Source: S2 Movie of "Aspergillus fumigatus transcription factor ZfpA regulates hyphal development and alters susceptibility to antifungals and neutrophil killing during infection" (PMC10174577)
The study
The authors compare wild-type A. fumigatus (CEA10), a zfpA deletion strain (ΔzfpA) and a zfpA overexpression strain, in zebrafish larvae, with human neutrophils in culture, and under antifungal drugs, to test what ZfpA does during infection.

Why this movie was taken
It is the ΔzfpA example in a set of co-incubation movies, one per strain. Spores were grown for 8 h at 37°C to the germling stage, then freshly isolated primary human neutrophils were added at 100 per spore in RPMI + 2% serum, and the plate was taken at once to an inverted epifluorescence microscope (20x objective, 37°C, 5% CO2). Left panel: brightfield, neutrophils (unlabelled) and germling. Right panel: RFP expressed in the fungal cytoplasm, shown in grey; the authors use its presence to score a germling as alive. One image every 3 min for 12 h; the printed clock runs from 0 to 720 min. Playback 10 frames/s. Scale bar 20 µm.

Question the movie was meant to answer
How do neutrophils behave around a ΔzfpA germling, and what happens to the germling's growth and its RFP signal over time?

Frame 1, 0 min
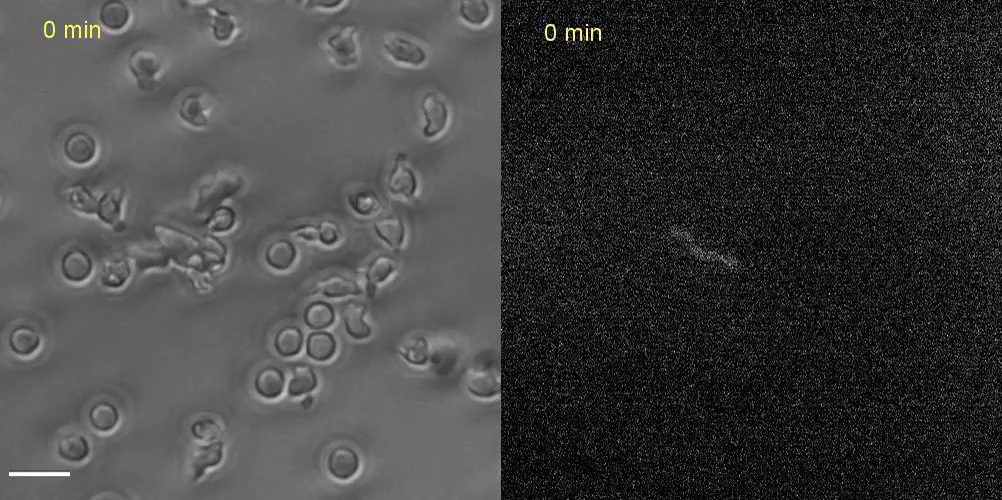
A human neutrophil attack on a young *Aspergillus fumigatus* germling is already under way. The germling, lacking the transcription factor ZfpA, is a short tube that normally extends by delivering wall material to its tip and adds new tips by branching; earlier work links ZfpA to branching. Neutrophils crawl by actin-driven polarisation and, in other studies, recognise exposed wall sugars such as β-glucan. They cannot easily engulf a long filament, so they spread on it and release oxidants and granule proteins, sometimes extracellular traps. The experiment asks whether the mutant can keep growing under this pressure, with cytoplasmic RFP as the sign of life.

The germling is alive by that criterion: weak but continuous RFP fills a roughly 25 µm filament with no visible side branch. Several neutrophils are clustered and flattened at the same place, so contact came within the short interval before imaging, through chance settling, chemotaxis or both. Elsewhere, many neutrophils are still round, probably freshly settled and not yet polarised, while others are elongated or irregular, as expected of cells adhering and starting to crawl. One frame cannot show their direction of travel, and the RFP is so near background that modest dimming will be hard to judge.

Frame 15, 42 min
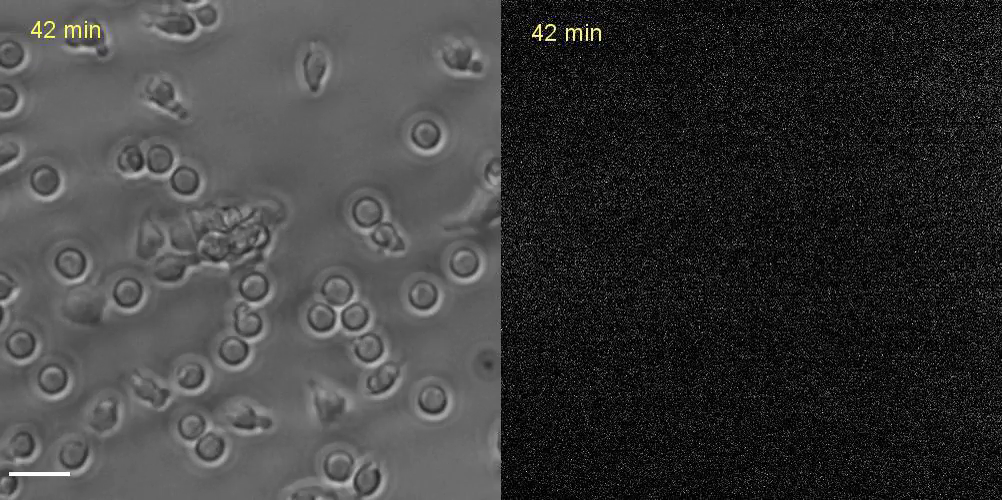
The neutrophils have converged on the ΔzfpA germling, and it appears to have been killed within about half an hour. From 12 to 21 min the few attached cells became a tight, multilayered pile, consistent with swarming, in which engaged neutrophils recruit others, partly through LTB4 (seen against *Candida*, PMC7184738). They also moved their target: RFP swung through a large angle by 3 min, shrank to a bright spot at 6 to 9 min, probably the filament tipped on end, then reappeared lying at a different angle.

RFP then turned patchy, suggesting uneven cytoplasm. It fell steeply after 21 min, was faint at 27 min, left only a trace at 36 min and was gone by 42 min, with no elongation beforehand. Oxidants and granule proteins probably breached the membrane, letting RFP leak out or be degraded; hyphae killed by human granulocytes also fade (PMC5960683). Bleaching is an unlikely cause: total RFP at 21 min was still above its starting level, and surviving germlings of the other strains, imaged at the same interval, keep RFP for hours. Overlying cells could contribute.

The pile persists after the signal disappears. Many neutrophils elsewhere remain round, so their shape is not just recent settling, as I suggested earlier; not every cell is recruited.

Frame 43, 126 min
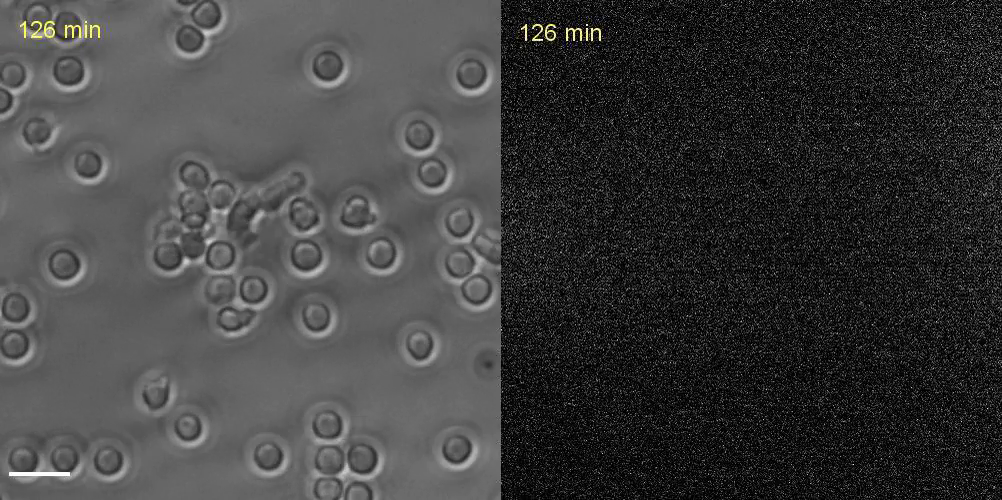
The ΔzfpA germling shows no recovery: RFP stays at background for the whole 84 minutes, and no growing hypha clearly emerges from the neutrophils. Because the pile loosens without the signal returning, masking by overlying cells becomes less likely. Bleaching is also a poor explanation, since living germlings of the other strains keep their RFP far longer at the same imaging interval. The lost signal therefore points to death, and the lack of outgrowth agrees with it.

The neutrophil cluster outlasts the signal, probably because the dead wall still offers β-glucan and attached cells keep signalling. It also remodels: its outline and members keep changing, and around 99 min several polarised cells gather beside it. By 126 min it is looser, with rounder cells and a rod-like body of about 25 µm projecting from one side. This could be the germling's remains coated by neutrophils, or stretched neutrophils.

Away from the cluster, most neutrophils are now round and fewer are elongated, suggesting that crawling has declined. Round cells still change position between frames, so many are probably loosely attached and drifting.

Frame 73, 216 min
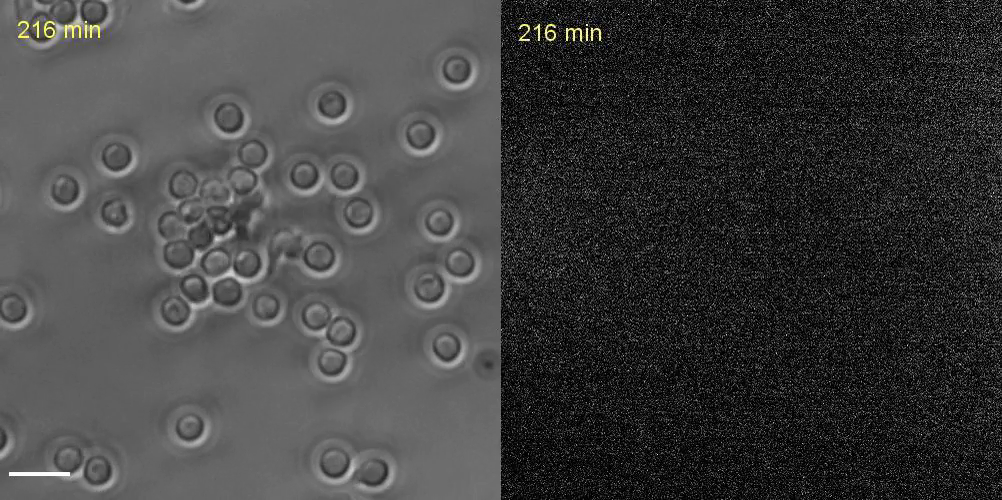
The ΔzfpA germling remains silent: RFP stays at background and no hypha emerges for another 90 minutes. Three hours without RFP makes death more likely than a temporary arrest. The missing signal is the stronger evidence: in the companion overexpression movie, a germling held without outgrowth for more than eight hours kept its RFP and later grew.

The neutrophil cluster now has a persistent, dense, granular core and a changing fringe. Round cells form a broad raft around 141 min, then disperse and regroup, so many are probably loosely held or drifting. The core stays in place, probably because tightly adherent neutrophils, perhaps with dying cells or extracellular DNA, remain bound to fungal wall.

The rod-like body beside it swings through several angles, varies in length and ends as an irregular mass with a thin tail. This favours a deformable neutrophil or tethered debris over a rigid germling.

A few elongated or irregular neutrophils keep appearing up to 213 min, so crawling has declined but not stopped. At 216 min nearly all are round, consistent with lost polarisation, though not necessarily death.

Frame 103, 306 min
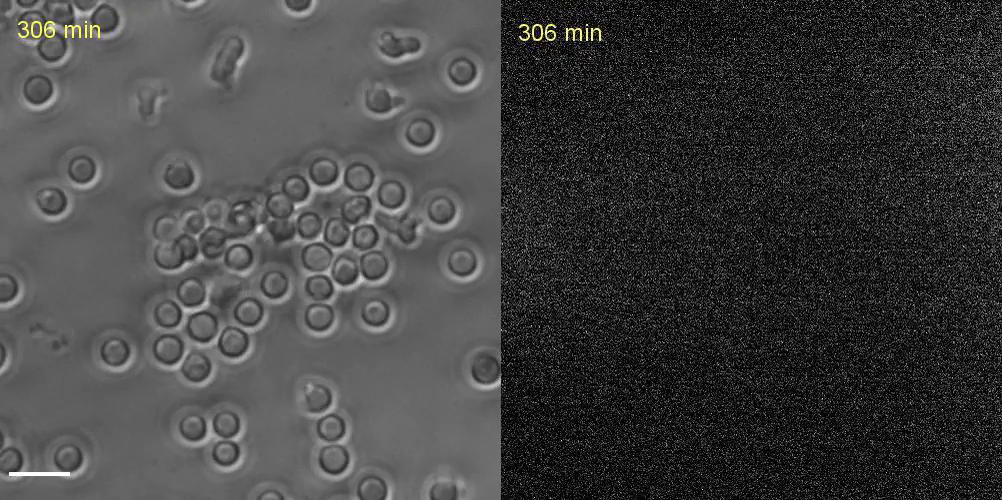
The ΔzfpA germling stays silent, with RFP at background and no hypha emerging, while motile neutrophils remain active around its presumed remains. Irregular, ruffled cells appear from 231 min, two elongated cells lie beside the cluster at 276 min, and several are polarised at 306 min. Some neutrophils can therefore still polarise after five hours.

Around the core, smooth round cells gather into a larger raft, mostly between 276 and 291 min, and then rearrange. Their passive-looking shifts suggest drift and weak adhesion rather than a second swarm. At about 9 µm across, they are the size expected of rounded, resting neutrophils.

The core stretches into a band by 291 min and is compact again at 306 min, probably as adherent neutrophils pull on it. The former rod-like body is now a dark, compact mass beside it, strengthening the case for a deformable cell or debris. Thin beaded strands at 231 and 246 min could be extracellular DNA or cell fragments, but there is no DNA stain to tell.

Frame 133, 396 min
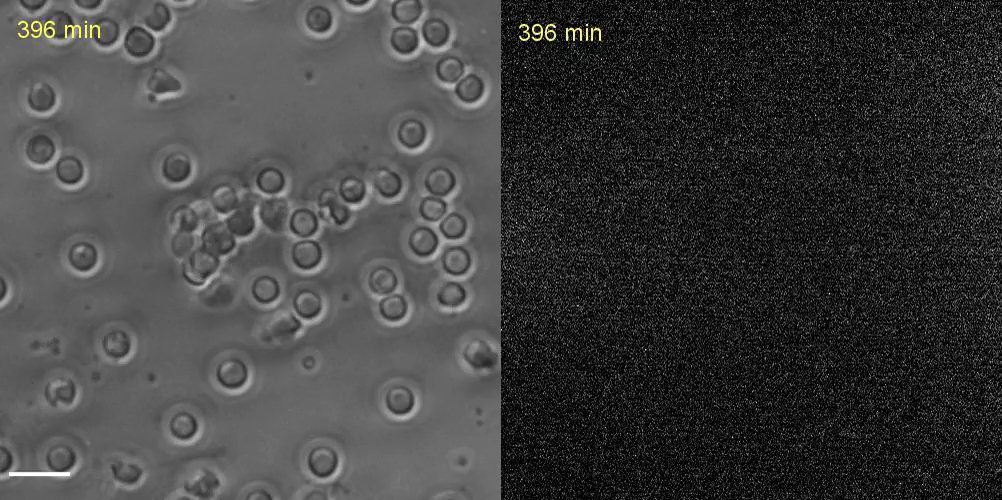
The ΔzfpA germling gives no sign of revival: RFP stays at background and no hypha leaves the pile, now six hours after the signal was lost. The neutrophil response is no longer building; cells exchange around a persistent core. The raft of round cells has broken up by 321 min, and a single-file chain hanging from the core at 336 to 351 min is detached and clumped by 366 min, again suggesting weak adhesion and drift.

Within the core, several cells become smooth and dark without the bright rim of their neighbours, probably because they have flattened or are dying. An irregular cell at its edge keeps changing shape without leaving, as a tethered live neutrophil might. Others still spread or polarise, notably at 381 and 396 min. Small particles become more noticeable from 366 min, perhaps fragments of dying neutrophils, but no death marker confirms this.

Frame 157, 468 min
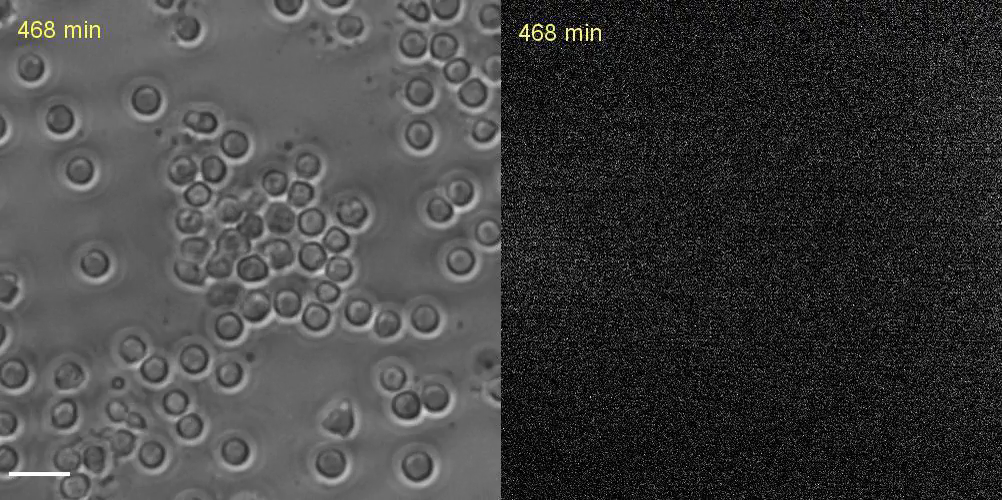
The neutrophil cluster is growing again, although its presumed target, the ΔzfpA germling, shows no life: RFP stays at background and no hypha emerges more than seven hours after the signal was lost. Round cells fill the gap beside the core by about 444 min and then form a broad, close-packed sheet, some with flattened sides where they touch.

Round cells also become about half as numerous again across the whole field, so the cluster is probably growing because more cells are settling or drifting everywhere. Few polarised cells visibly approach it, and in other work recruitment to *Candida* swarms had ended by about four hours (PMC7184738), so this looks like passive accumulation rather than a renewed swarm. Many newcomers hold their places from 444 to 468 min, probably retained by contact with neighbours, sticky debris or extracellular DNA.

The dark, flattened core cells barely move, consistent with firm attachment or death. The irregular edge cell stays bent until about 435 min and is rounder from 438 min. Away from the core, a loose second group gathers with debris and elongated cells around 444 min, so some neutrophils apparently still change shape without a visible living fungus.

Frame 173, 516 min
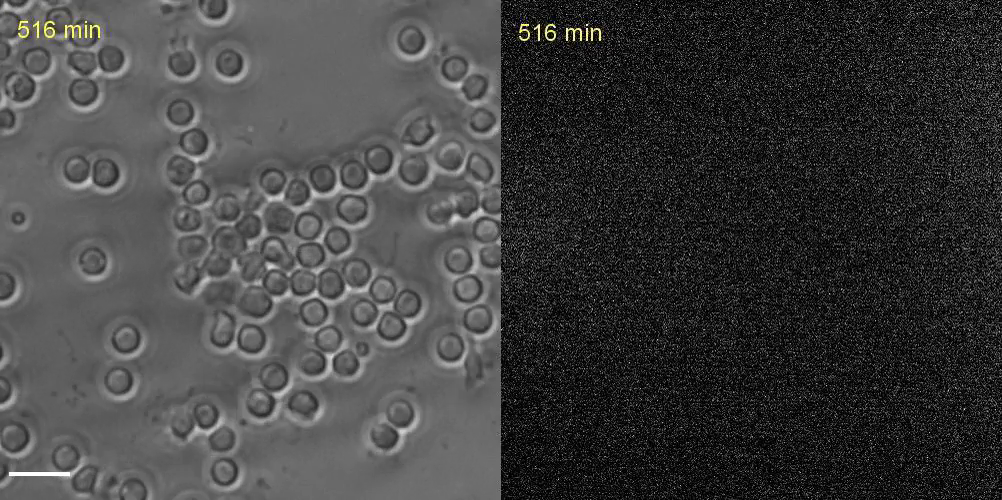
The neutrophil aggregate now behaves as a held inner zone with a rapidly exchanging fringe, and its presumed target, the ΔzfpA germling, remains silent: RFP stays at background and no hypha emerges, eight hours after the signal was lost. The dark core cells and several round cells beside them keep their places throughout. Outer cells form chains and arms that rearrange within 6 to 15 min, and by 516 min they extend as a curved file and a looser sheet. The retention I described at 468 min therefore applies mainly near the core, where adhesion, debris or extracellular DNA probably holds cells; the fringe seems only weakly attached.

Some core neutrophils are still active: one position holds a pointed cell at 483 min and an angular one at 516 min, though cell exchange could contribute. Another appears to deteriorate: a smooth, crescent-shaped cell on the core's outer margin turns ragged and loses its clear outline between 468 and 483 min, then stays in place, perhaps dying while still attached. One isolated round neutrophil barely moves for 48 min, so roundness need not mean loose attachment.

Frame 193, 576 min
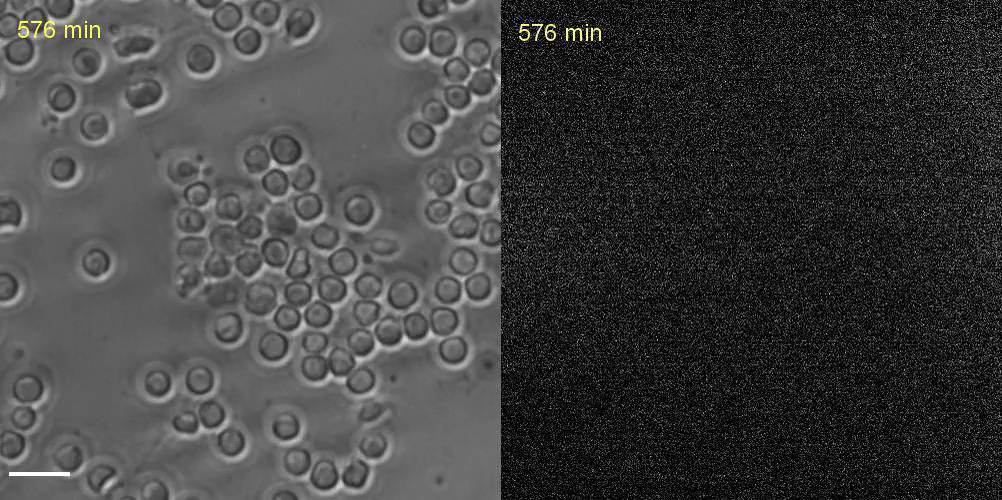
The attack has settled into a standoff with what is probably a corpse: nine hours after RFP disappeared, the ΔzfpA germling still shows no signal and no hypha grows from the pile. The dark core neutrophils again keep their places, whereas the outer file is gone by 525 min and a new sheet, then a chain bridging to neighbouring cells, replaces it. Mostly round cells rearrange within about 10 min, so drift and weak contact still explain the fringe better than renewed chemotaxis.

At the core's inner edge, one position holds an angular cell, then a broader one, and a lens-shaped one at 567 min; by 576 min it holds a round cell beside a narrow, bottle-shaped one. This strengthens the case for live, attached neutrophils remodelling their cortex there, although exchange remains possible. Lumpy, granular cells appear in the fringe around 546 min and a few thin, faint ones by 576 min, perhaps dying or flattened. Without a death marker, neutrophil viability stays unresolved.

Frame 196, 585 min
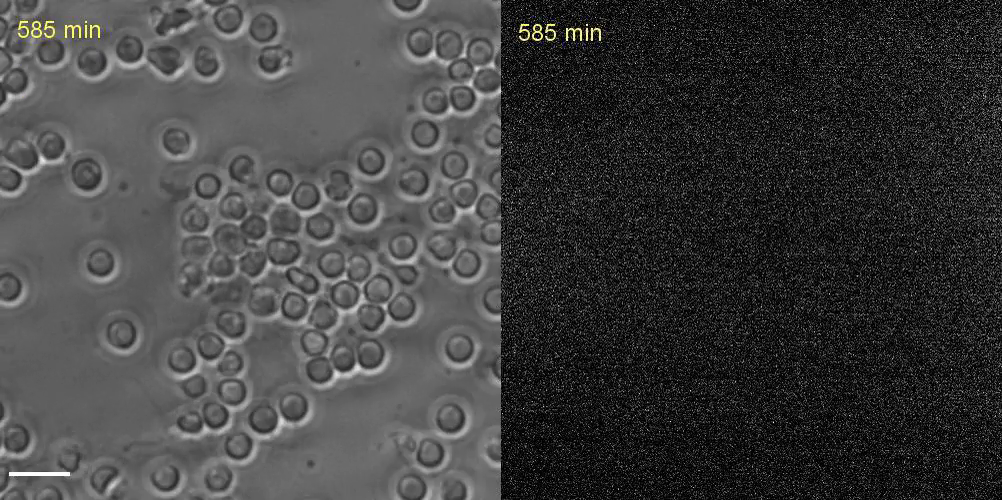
The neutrophils on the core's inner edge are still actively changing shape, while the ΔzfpA germling stays silent, with no RFP and no emerging hypha. The bottle-shaped cell narrows to a teardrop by 579 min, then becomes a tilted, bean-like cell that has shifted only a few micrometres. Its round neighbour turns angular, appears stretched alongside it at 582 min, and is broad again by 585 min. These successive shapes in nearly fixed places make cell exchange less likely than I allowed earlier. Actomyosin contraction in live, attached cells is the probable cause, although crowding could squeeze them too.

The dark core cells beside them hold still, so firmly anchored or dying cells probably sit next to viable ones. In the fringe, the bridging chain is broken by 579 min, and by 582 min mostly round cells form a loose file linking the core to a separate small group. Such rapid regrouping without obvious polarisation again fits drift and weak contact, not directed recruitment.

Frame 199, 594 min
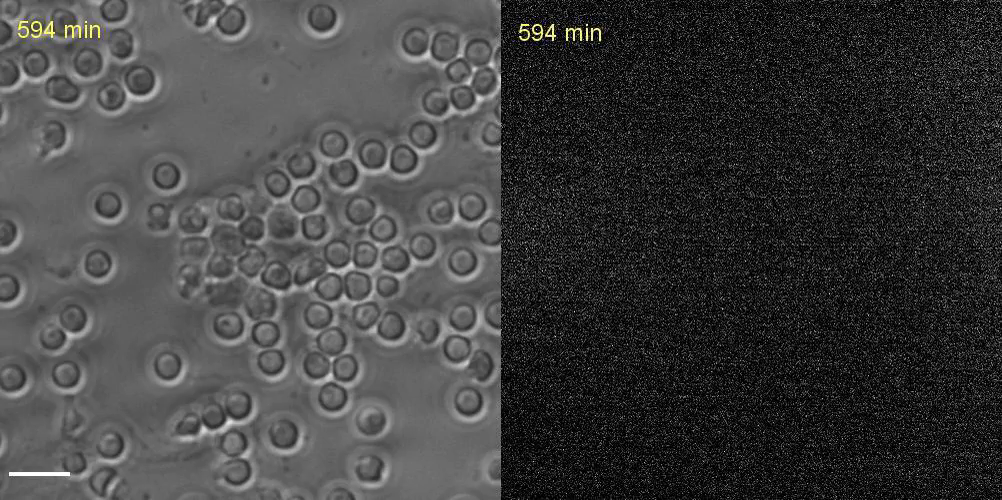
The pair of live-looking neutrophils on the core's inner edge is now rearranging as well as reshaping, while the ΔzfpA germling stays silent, with RFP at background and no emerging hypha. The bean-like cell lies flat by 588 min, tilts the opposite way by 591 min and then fattens. Its broad neighbour becomes wedge-shaped and slides about 7 µm to sit beside it, rounding as it settles. Both moves are gradual and local, so the cells probably keep some attachment while contracting their cortex, although the neighbour's shift could partly be a push from crowding. The dark core cells remain fixed.

The fringe file linking to the small group below has broken by 591 min, and new files of round cells extend from the core by 594 min. A cluster of round cells well away from the core keeps its arrangement throughout, so retention does not require visible fungal remains; adhesion to the plate or to each other is probably enough.

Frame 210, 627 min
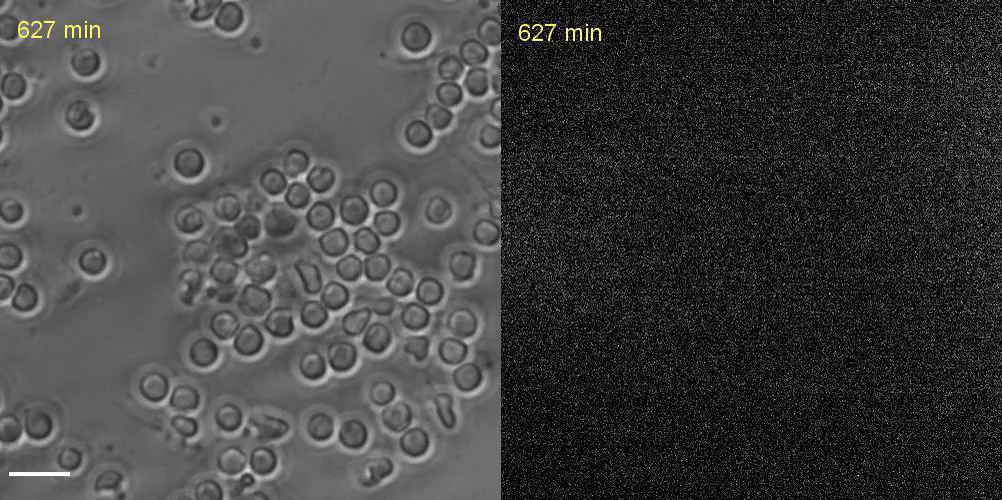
While the ΔzfpA germling remains silent, live-looking and failing neutrophils sit side by side in the core. On its inner edge the bean-like cell turns as it reshapes: it lies nearly flat at 600 min, is a narrow rod by 615 min, then swings through an oblique angle to stand almost upright by 627 min. Staying close to its starting place, it is probably pivoting on an attachment while its cortex contracts, although jostling neighbours could help turn it. Its partner narrows to a wedge at 615 min and probably slips away.

At the opposite margin, one broad, dark, flattened cell draws in from roughly 13 µm to a compact dark remnant with a small separate body beside it, between about 609 and 627 min. Shrinkage and fragmentation of a dying neutrophil would explain this, though no death marker confirms it. Most other dark core cells stay fixed.

In the fringe, a file of round cells at 621 min breaks into a looser sheet. Elongated cells appear there by 627 min, while a lobed one changes outline in roughly one place, so some neutrophils probably remain active after ten hours.

A thin strand about 25 µm long appears beside the distant cluster by 609 min and bends between frames. It appears too abruptly for hyphal growth and lacks RFP; tethered debris or extracellular DNA is likelier.

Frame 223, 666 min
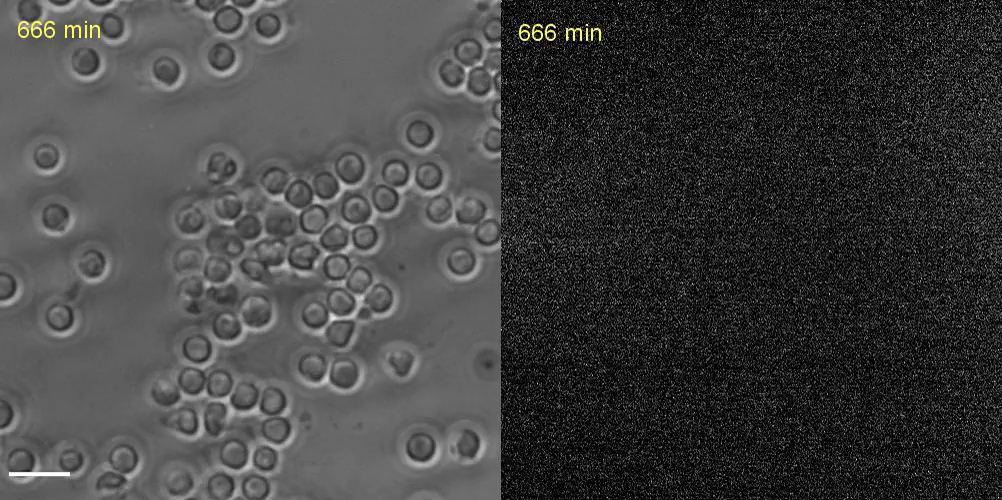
The neutrophil on the core's inner edge keeps remodelling for another 39 minutes. It is still narrow and upright at 633 min, swings to the opposite slant by 639 min, then shortens among angular neighbours. At 654 min the cells there carry a frilled, beaded margin, and by 666 min several lumpy cells lie in a row. Live cells may be ruffling, or one may be blebbing and breaking up as it dies; identity becomes uncertain here because the cells crowd together.

The dark core cells stay anchored but do not stay unchanged. The shrunken one at the outer margin remains a dark clump with a separate small body, beside its ragged neighbour, and a broad one about 11 µm across shows a clear, vacuole-like spot by 651 to 663 min. Both changes fit ageing or dying cells.

In the fringe, the lobed neutrophil keeps changing outline within about 10 µm while round cells come and go, and a pointed one below the core holds its place as others gather around it. Firmly attached, misshapen neutrophils probably catch drifting cells, so chains can form without recruitment; a file links that group to the core by 666 min.

The ΔzfpA germling remains silent, with RFP at background and no emerging hypha.

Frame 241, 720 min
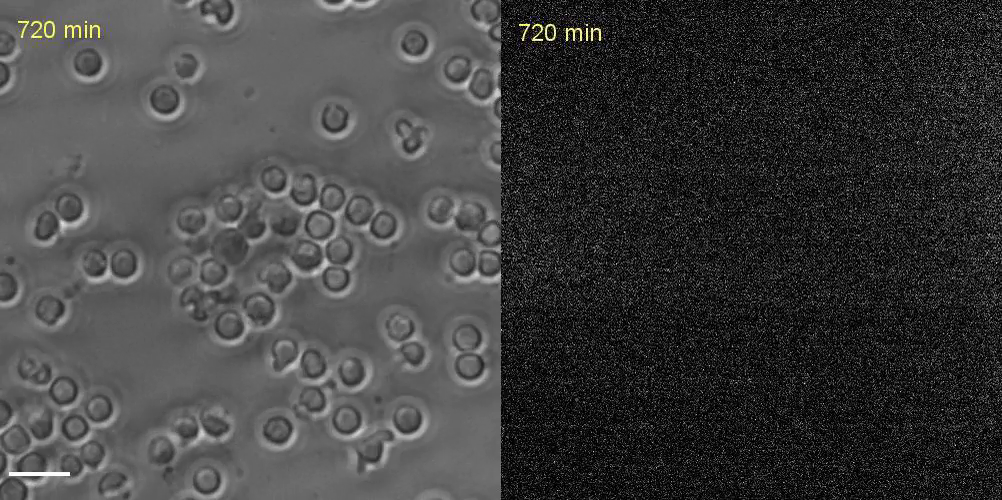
The movie ends with no sign that the ΔzfpA germling survived: RFP has stayed at background for more than 11 hours since 42 min and no hypha has emerged, so early killing remains the best reading. Attributing that to ZfpA loss needs quantified comparison with the other strains.

One anchored core neutrophil probably fails here. A broad dark cell loses its vacuole-like spot by 684 min and is a smooth, dark, featureless disc by 708 to 720 min, 11 to 12 µm across against roughly 9 µm for its round neighbours. It was already about that wide by 636 min, so this is a loss of internal texture rather than swelling; death or further flattening would fit. The shrunken remnant and the ragged cell near it remain attached as dark, beaded bodies. Angular cells beside them keep changing outline in place.

Other neutrophils still polarise: a cell about 20 µm long lies above the core at 684 min, and a tailed one beside it at 693 min. A three-lobed cell at 720 min may be blebbing. The lower fringe detaches and regroups while the core holds, so firm attachment outlasts fungal viability.

